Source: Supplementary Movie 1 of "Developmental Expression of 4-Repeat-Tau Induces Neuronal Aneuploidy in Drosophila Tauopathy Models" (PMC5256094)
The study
The authors express human Tau isoforms with 3 or 4 microtubule-binding repeats in Drosophila, during development or only in adults, and examine adult eyes and lifespan, and cell division in larval eye discs and brains.

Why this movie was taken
It is the wild-type control, without human Tau, for live imaging of mitosis in neuronal progenitors. It shows a dissected third-instar larval brain on an inverted confocal microscope; the supplement describes the filmed dividing cell as a ganglion mother cell. Jupiter:GFP (green) reports microtubules and Histone:RFP (red) reports DNA. There is one panel with many neighbouring cells in view; no arrow in the first or last frame marks the cell of interest. The printed clock runs from 0.00 to 15.18 min over 47 frames, about 0.33 min (20 s) apart if it counts in decimal minutes. Yellow scale bar 5 µm.

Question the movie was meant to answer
How do the microtubules and the DNA of a wild-type progenitor behave during mitosis, and with what timing?

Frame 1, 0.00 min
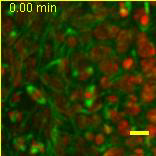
The larval brain is building adult neurons: neuroblasts divide asymmetrically, renewing themselves and budding off ganglion mother cells, which typically divide once more into two neurons or glia. Each division depends on microtubules switching from an interphase array to a bipolar spindle that captures the kinetochores, aligns the chromosomes and then pulls the sister chromatids apart once the spindle checkpoint is satisfied. Jupiter:GFP binds those microtubules and Histone:RFP marks the chromatin, so this control sets the normal order and timing against which Tau, itself a microtubule-binding protein, can be judged.

The tissue is already proliferating out of step. Most cells are in interphase, with diffuse, rounded chromatin and only faint microtubules around it, but two in the middle of the tissue have compact bipolar spindles, their Jupiter signal concentrated in two polar masses on either side of histone-labelled chromosomes. That arrangement fits late prometaphase or metaphase, though one frame cannot exclude early anaphase. These spindles are only about 5 µm long, which suits small progenitors such as ganglion mother cells. Just above the central spindle, two separate Jupiter foci flank weaker chromatin, probably separated centrosomes in a cell entering mitosis or a spindle partly out of focus. Near the upper right, another cell has compact, bright chromatin overlapped by two Jupiter masses, so it is probably also in mitosis. At the tissue edge beside it, a Jupiter rod ends on compact chromatin that carries a Jupiter cap on its far side, as in late telophase. Other elongated microtubule bundles probably belong to cell processes.

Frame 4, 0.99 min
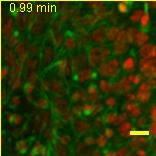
Both spindles have passed from metaphase into anaphase within a minute, so the spindle checkpoint has been satisfied and sister cohesion cut, presumably by APC/C-activated separase. In the central cell the chromatin is still one compact mass at 0.33 min, stretches apart at 0.66 min, and by 0.99 min forms two masses about 5 µm apart, each capped by Jupiter on its outer side. The cell to its left separates its chromatin almost in step.

The chromosomes move close to their poles, as expected when kinetochore microtubules shorten (anaphase A). In the central cell the poles also spread from roughly 4 to 7 µm, so spindle elongation (anaphase B) overlaps with it. The fading of Jupiter along the left spindle fits microtubule loss, though focus may contribute.

The cell above is earlier in mitosis: its two Jupiter foci become sharper and move slightly apart around still-diffuse chromatin. This favours prophase centrosomes over an out-of-focus spindle.

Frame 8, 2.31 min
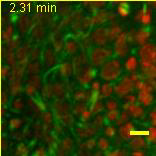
Both dividing cells move from anaphase B into late anaphase or early telophase, rebuilding the spindle into a central spindle between the sister chromatids. In each, the two histone masses go from about 5 µm to about 8 µm apart; in the central cell most of this gain comes before 1.65 min and the rest is slow. Jupiter fades at the poles as a faint midzone appears, then brightens sharply by 2.31 min into a bundle about 5 µm long. In other cells, falling Cdk1 activity lets PRC1/Feo crosslink antiparallel microtubules while kinesins slide and stabilise them, so the same probably happens here. The bundle also positions the cleavage furrow, but these markers do not show furrowing directly.

The cell above remains in prophase: chromatin is still diffuse, and the line joining its two Jupiter foci has swung by about 55°. The centrosomes are probably moving around the nucleus, though their 4 µm spacing, down from 5 µm, could partly reflect tilt out of the optical plane.

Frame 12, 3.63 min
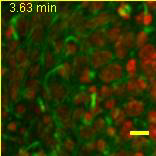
The two dividing cells are now in telophase, with spindle elongation over and the central spindle compacting. In the central cell the sister chromatin masses stop separating, at about 7.5 µm against 8 µm earlier, while the Jupiter bundle between them pulls in its faint tips, from about 5.5 to 4.5 µm, and narrows by about a quarter. Most of this happens by 2.97 min, and the bundle is brighter as it tightens. The left cell's bundle narrows too, ending dimmer and uneven. The likeliest cause is an actomyosin ring squeezing the microtubules into a midbody precursor, although PRC1/Feo crosslinking and loss of outer microtubules could contribute; the membrane is unlabelled, so ingression is inferred.

The cell above is progressing through prophase: its Jupiter foci stay about 4 µm apart with no spindle yet, but its chromatin has brightened by about a quarter since 2.31 min, as expected of condensing chromosomes, unless it has simply come into better focus.

Near the tissue's upper left edge, another cell's two foci lengthen toward each other beside brighter, compact chromatin, probably early spindle assembly. At the lower left edge, a further cell probably enters anaphase: its compact chromatin, partly overlapped by Jupiter at 2.31 min, lies as two masses nearly 3 µm apart by 3.30 min, the farther one faint.

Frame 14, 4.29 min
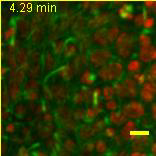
The two dividing cells stay in telophase, and the central spindle is now persisting rather than shrinking fast. In the central cell the Jupiter bundle holds at about 3.5 to 4 µm, only slightly thinner and dimmer, as expected for crosslinked midzone microtubules settling into a midbody precursor. The sister chromatin masses draw closer, from about 7.5 to 6 µm, mostly after 3.96 min, and the upper one shifts beside the bundle's end. The daughter nuclei are probably relaxing back into their cells as polar pulling ends, though tilt or drift could contribute. A Jupiter cup now sits on the outer side of the lower sister, where its centrosome should lie, so an interphase array may be regrowing there. The left cell's bundle keeps its length, about 3.3 µm, but dims by roughly a fifth, through disassembly or loss of focus.

Near the tissue's upper left edge, the two poles move from about 4 to 5 µm apart and line up with compact chromatin between them. This strengthens the case for a bipolar prometaphase spindle.

The cell above the central one has rounder, brighter chromatin, which is probably still condensing, but it lacks a clear spindle.

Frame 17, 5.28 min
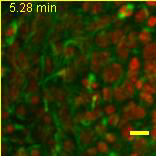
The cell above the central one appears to have left prophase and entered prometaphase. By 4.95 min its chromatin, a single rounded mass at 4.29 min, has broken into smaller clumps, and by 5.28 min these flank microtubules running down from the bright upper Jupiter focus toward a much weaker lower one. The nuclear envelope has probably opened, letting centrosomal microtubules reach the chromosomes. The unequal poles may reflect tilt or an immature spindle.

The upper-left cell's two polar masses join into a continuous spindle, just over 4 µm between pole centres, with chromatin at its middle, as kinetochore capture and microtubule bundling would produce. Near the upper right, the cell already carrying compact chromatin and two Jupiter masses now shows its spindle clearly: by 5.28 min the poles lie about 3 µm apart, up from 2 µm, with chromatin between them. Its spindle is turning into the optical plane or beginning to lengthen.

At the lower left edge, a short Jupiter rod appears by 4.95 min beside the brighter chromatin mass of the cell that split about two minutes earlier, as expected of its compacting central spindle.

In the central telophase cell, the Jupiter bundle thins and dims but stays above 3 µm long. The left cell's bundle also persists as a thin rod of unchanged length. Both suggest that stable midzone microtubules outlast the spindle.

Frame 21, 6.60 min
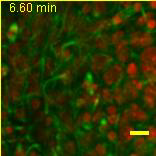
The progenitor above the first divider is completing its bipolar spindle. Its weak lower pole strengthens, most clearly from 6.27 min, and the poles move from roughly 2.5 to 3.7 µm apart, with chromatin clumps spread across the axis between them. This fits prometaphase, with the second centrosome's microtubules capturing kinetochores and balancing the first pole, though a flattening tilt could add to the effect.

The upper-right cell has entered anaphase. By 5.61 min its chromatin lies as two masses about 3.4 µm apart, each beside its own Jupiter pole, and the poles have spread from 3 to nearly 5 µm, so spindle elongation again overlaps chromosome separation. By 6.60 min the sisters are about 6.4 µm apart, polar Jupiter has faded and a broad, faint Jupiter band fills the space between them. Their pace matches the first divider's.

The upper-left spindle looks shorter, about 3 µm between poles, perhaps through tilt, with no clear separation of its chromatin.

The first divider's midzone bundle persists but keeps thinning. The left cell's rod now looks continuous with a long curved process, so its persistence is weaker evidence for midzone stability than I suggested.

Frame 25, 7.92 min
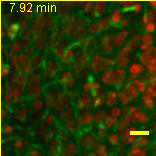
The progenitor above the first divider has reached metaphase. Its scattered chromatin clumps gather by about 7.26 min and by 7.92 min form a thin plate about 4 µm wide across the spindle axis. Its poles stay roughly 4 µm apart, so the chromosomes are congressing within a spindle of near-constant length, probably as kinetochores become bioriented and opposing forces balance. This comes about 3 min after the first signs of prometaphase; the sisters have not separated.

The upper-right cell is now in telophase. The broad, faint Jupiter band at 6.60 min narrows to about half its width and brightens into a rod about 3.5 µm long, mostly by 7.26 min, while the sister chromatin masses stay 6 to 7 µm apart. This repeats the first divider's central-spindle compaction, about 2 min after anaphase onset. A Jupiter cup forms on the outer side of the lower-left sister, as it did beside the first divider's lower sister, probably a centrosomal interphase array regrowing.

The first divider's Jupiter remnant shortens to about 2 µm, consistent with further midzone disassembly, although tilt could contribute. The upper-left spindle still shows no clear anaphase.

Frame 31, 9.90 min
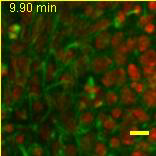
The progenitor above the first divider is holding in metaphase, more than 2 min after its chromosomes gathered. Its histone-labelled plate stays between the two Jupiter poles while the spindle tips by about 15° to an oblique angle at 9.24 min and then swings back through about 25° by 9.90 min, so the spindle can rock, probably through astral pulling at the cortex, without losing alignment. The poles stay 3.4 to 3.9 µm apart throughout and the plate stays about 3.5 µm wide, though it is slightly thicker at 9.90 min, probably from a little tilt. The steady spindle length shows that anaphase has not begun, so the spindle checkpoint may still be unsatisfied.

In the upper-right telophase cell, the Jupiter rod persists but thins and dims, as the sister chromatin masses draw from about 6 to under 5 µm apart, mainly after 9.24 min. Jupiter still wraps the outer side of the lower-left sister, which supports an interphase array regrowing there.

The first divider's remnant holds at about 2 µm, consistent with a stable midbody. The upper-left cell still shows no clear anaphase.

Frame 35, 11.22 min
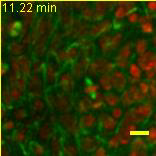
The progenitor above the first divider is still in metaphase, probably because its spindle checkpoint has not yet released APC/C, or has only just done so. Its histone-labelled chromatin tightens, from about 3.5 to 3 µm across, while the poles lie 3.3 to 3.9 µm apart. The spindle turns by roughly 15° with its plate intact, and its lower pole brightens, either from more microtubules or better focus. Metaphase has now lasted at least 3.3 min. In larval neuroblasts the last checkpoint signal leaves the kinetochores about 1.8 min before anaphase (PMC4660220), so a plate that looks idle may already be committed.

In the upper-right telophase cell, the Jupiter rod persists but fades, as expected of a maturing midbody, and the sister chromatin masses draw closer still, from about 4.6 to 3.7 µm. The bright Jupiter patch is continuous with the cup that wrapped the lower-left sister and has stayed nearly in place, while that sister has moved away from it toward the other. It is therefore probably the daughter's own centrosomal array, left behind as the nucleus recoils, although it could belong to a neighbour.

The first divider's remnant dims further. The upper-left cell's two Jupiter masses lie only about 2 µm apart with chromatin beside and between them and no visible anaphase. Because the same two masses framed a clear bipolar spindle earlier, this is most simply that spindle seen tilted.

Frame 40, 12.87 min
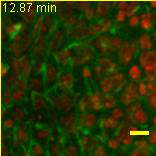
The progenitor above the first divider has now entered anaphase, so its spindle checkpoint has probably been satisfied and separase has cut sister cohesion. At 11.55 min its chromatin is still one mass, unusually compact, but the poles have already spread to 4.7 µm. By 11.88 min two masses lie about 3 µm apart and the poles more than 6 µm, so anaphase B overlaps anaphase A. The sisters reach about 5 µm at 12.21 min, 6.6 µm at 12.54 min and 7 µm at 12.87 min, still parting but slowing, at about the first divider's pace. This cell took roughly 4 min from plate to anaphase, or 6.5–7 min from the first prometaphase signs, close to the 6–7 min in which larval neuroblasts go from nuclear envelope breakdown to mitotic exit (PMC4660220).

Polar Jupiter then fades, and by 12.87 min faint strands run between the sisters, probably an early central spindle not yet compacted. The lower sister arrives beside another nucleus, already there before anaphase, so its outline is less certain.

The upper-right cell's rod persists faintly, and its sisters now lie less than 4 µm apart. The upper-left cell's chromatin now lies mostly beside its two Jupiter poles, still without anaphase, as a strongly tilted spindle might appear.

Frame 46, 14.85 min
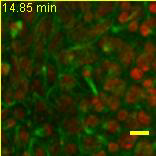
The progenitor above the first divider has gone from anaphase into telophase, building and then compacting its central spindle. The sisters finish separating, at about 8 µm, by 13.20–13.53 min, so spindle elongation has ended. Meanwhile the faint strands between them fill in by 13.20 min as a broad Jupiter band, which narrows step by step into one rod: about 2.6 µm wide at 13.20 min, 1.6 µm at 13.86 min and 1.1 µm at 14.85 min, about 5 µm long and twice as bright. Microtubules are therefore being bundled at the midzone; as before, furrow constriction probably squeezes them, with PRC1/Feo-type crosslinking helping. A single rod is recognisable 2–2.5 min after anaphase onset, much as in the first divider and the upper-right cell, but the tightening runs on to about 3 min, so the order looks reproducible in the wild type and the pace slightly variable.

A faint Jupiter cap appears on the outer side of the upper sister, possibly centrosomal microtubules regrowing as mitotic kinase activity falls, as in the earlier telophase cells.

The upper-right cell's rod is barely detectable at 14.85 min, through midbody thinning or focal drift, since neighbouring nuclei shift too. The upper-left cell again shows no anaphase, about 10 min after its chromatin first lay between two poles.

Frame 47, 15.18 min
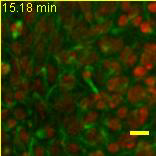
The last divider is still in telophase at the end of the movie, about 3.5 min after anaphase onset. Its compacted central spindle remains a single Jupiter rod about 5 µm long, with no clear change beyond frame-to-frame variation, as expected for stable crosslinked microtubules that will probably mature into a midbody. The Jupiter cap beyond the upper sister chromatin is still there and slightly clearer, which modestly supports centrosomal microtubule regrowth. The chromatin at the lower end now resolves into two histone-labelled bodies. The one touching the rod is probably the sister, which would put the sisters about 6.5 µm apart; the farther one lies near where another nucleus sat before anaphase, probably a daughter of the first divider. Nearby nuclei also shift focus, so a final approach of the sisters cannot be judged from this one frame.

The upper-left cell shows chromatin on both sides of the line joining its two Jupiter foci, which lie nearly 3 µm apart. This fits a prometaphase or metaphase spindle turning back toward the optical plane, still without anaphase.

For the best-followed progenitor, prometaphase signs to telophase took about 9 min; abscission is not seen.

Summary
Dividing progenitors supply the larval brain with neurons and glia. They rebuild one microtubule system repeatedly: centrosomal arrays become a bipolar spindle that aligns and separates the chromosomes, then a midzone bundle between the daughters. Jupiter and Histone show neighbouring cells doing this out of step.

Two cells began with metaphase-like spindles and entered anaphase by 0.66 min, almost together. By 2.31 min their sister chromatin lay about 8 µm apart with a central spindle between; in the central cell this compacted by 2.97 min and lingered as a thinning remnant. A cell at the upper right, in mitosis from the start, entered anaphase by 5.61 min and compacted its midzone by 7.26 min. A cell at the lower left probably did the same between about 3 and 5.3 min.

The progenitor above the central cell showed separated centrosomes from the start, and its chromatin brightened from about 2.6 min, probably condensing. Chromatin clumps appeared at 4.95 min, probably marking nuclear envelope opening. The chromosomes formed a plate by 7.26–7.92 min, held it, and separated by 11.88 min. Its central spindle became one rod by 13.86 min, tightened until 14.85 min and persisted to 15.18 min. Furrowing and checkpoint release are inferred, because neither membrane nor checkpoint proteins were labelled.

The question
The movie answers the question partly: the order is clear, the timing less so. In the best-followed cell, prometaphase lasted about 2.5–3 min (4.95 to 7.26–7.92), metaphase about 4 min (to 11.88), and anaphase onset to a compact midzone 2–3 min (13.86–14.85). Its 6.5–7 min from prometaphase signs to anaphase is close to the 6–7 min from envelope breakdown to mitotic exit in larval neuroblasts (PMC4660220). The frames at 3.63, 6.60, 11.22 and 15.18 min show prophase, prometaphase, metaphase and telophase in this one cell. The first divider and the upper-right cell repeat the later stages at a similar pace, about 2–2.5 min from anaphase onset to compact midzone. However, only one cell is followed from prophase to telophase, in one optical plane, with tilt and slow tissue drift of a few micrometres. Prophase onset and abscission are not captured, and no marker confirms ganglion mother cell identity.

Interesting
Unequal poles: the followed cell's two Jupiter foci were similar at 0.00 min, unequal at 3.63–6.60 min and nearly equal at 11.22 min. This may mean that one centrosome matured later, but tilt is a strong alternative; in the study's centrosomin movie without Tau, one centrosome also dims for a few frames and recovers. Confidence is low. Fast z-stacks with centrosomin or γ-tubulin and a cell-identity marker would test it.

Mobile spindle axis: the line joining the centrosomes swung by about 55° in prophase, and the metaphase spindle rocked through about 25° without losing its plate (7.92–11.22 min). In wing discs, spindle angles also vary widely in prometaphase and metaphase (PMC4958339). Astral microtubules pulled by cortical dynein could be searching for a division axis. I am fairly sure of the rotation, less of the cause; reducing Mud or dynein, with tissue drift tracked, would test it.

Lasting midzone remnant: in the first divider, Jupiter remained between the daughters until at least 11.22 min, over 10 min after anaphase, and the upper-right cell's rod was still faintly visible more than 7 min after it formed. Both could be stable midbodies delaying abscission. Confidence is moderate, because a nearby nucleus or process could be mistaken for the remnant late on. Feo, membrane and septin markers in longer movies would decide.

A slow neighbour: the upper-left cell had chromatin between two poles by 4.29–4.95 min yet showed no anaphase by 15.18 min, longer than the followed cell needed. Its poles came to lie only 2–3 µm apart, so the spindle is probably tilted and hard to stage. Confidence that it stayed in mitosis is moderate; z-stacks with a checkpoint reporter such as Mad2 would show whether it was delayed.

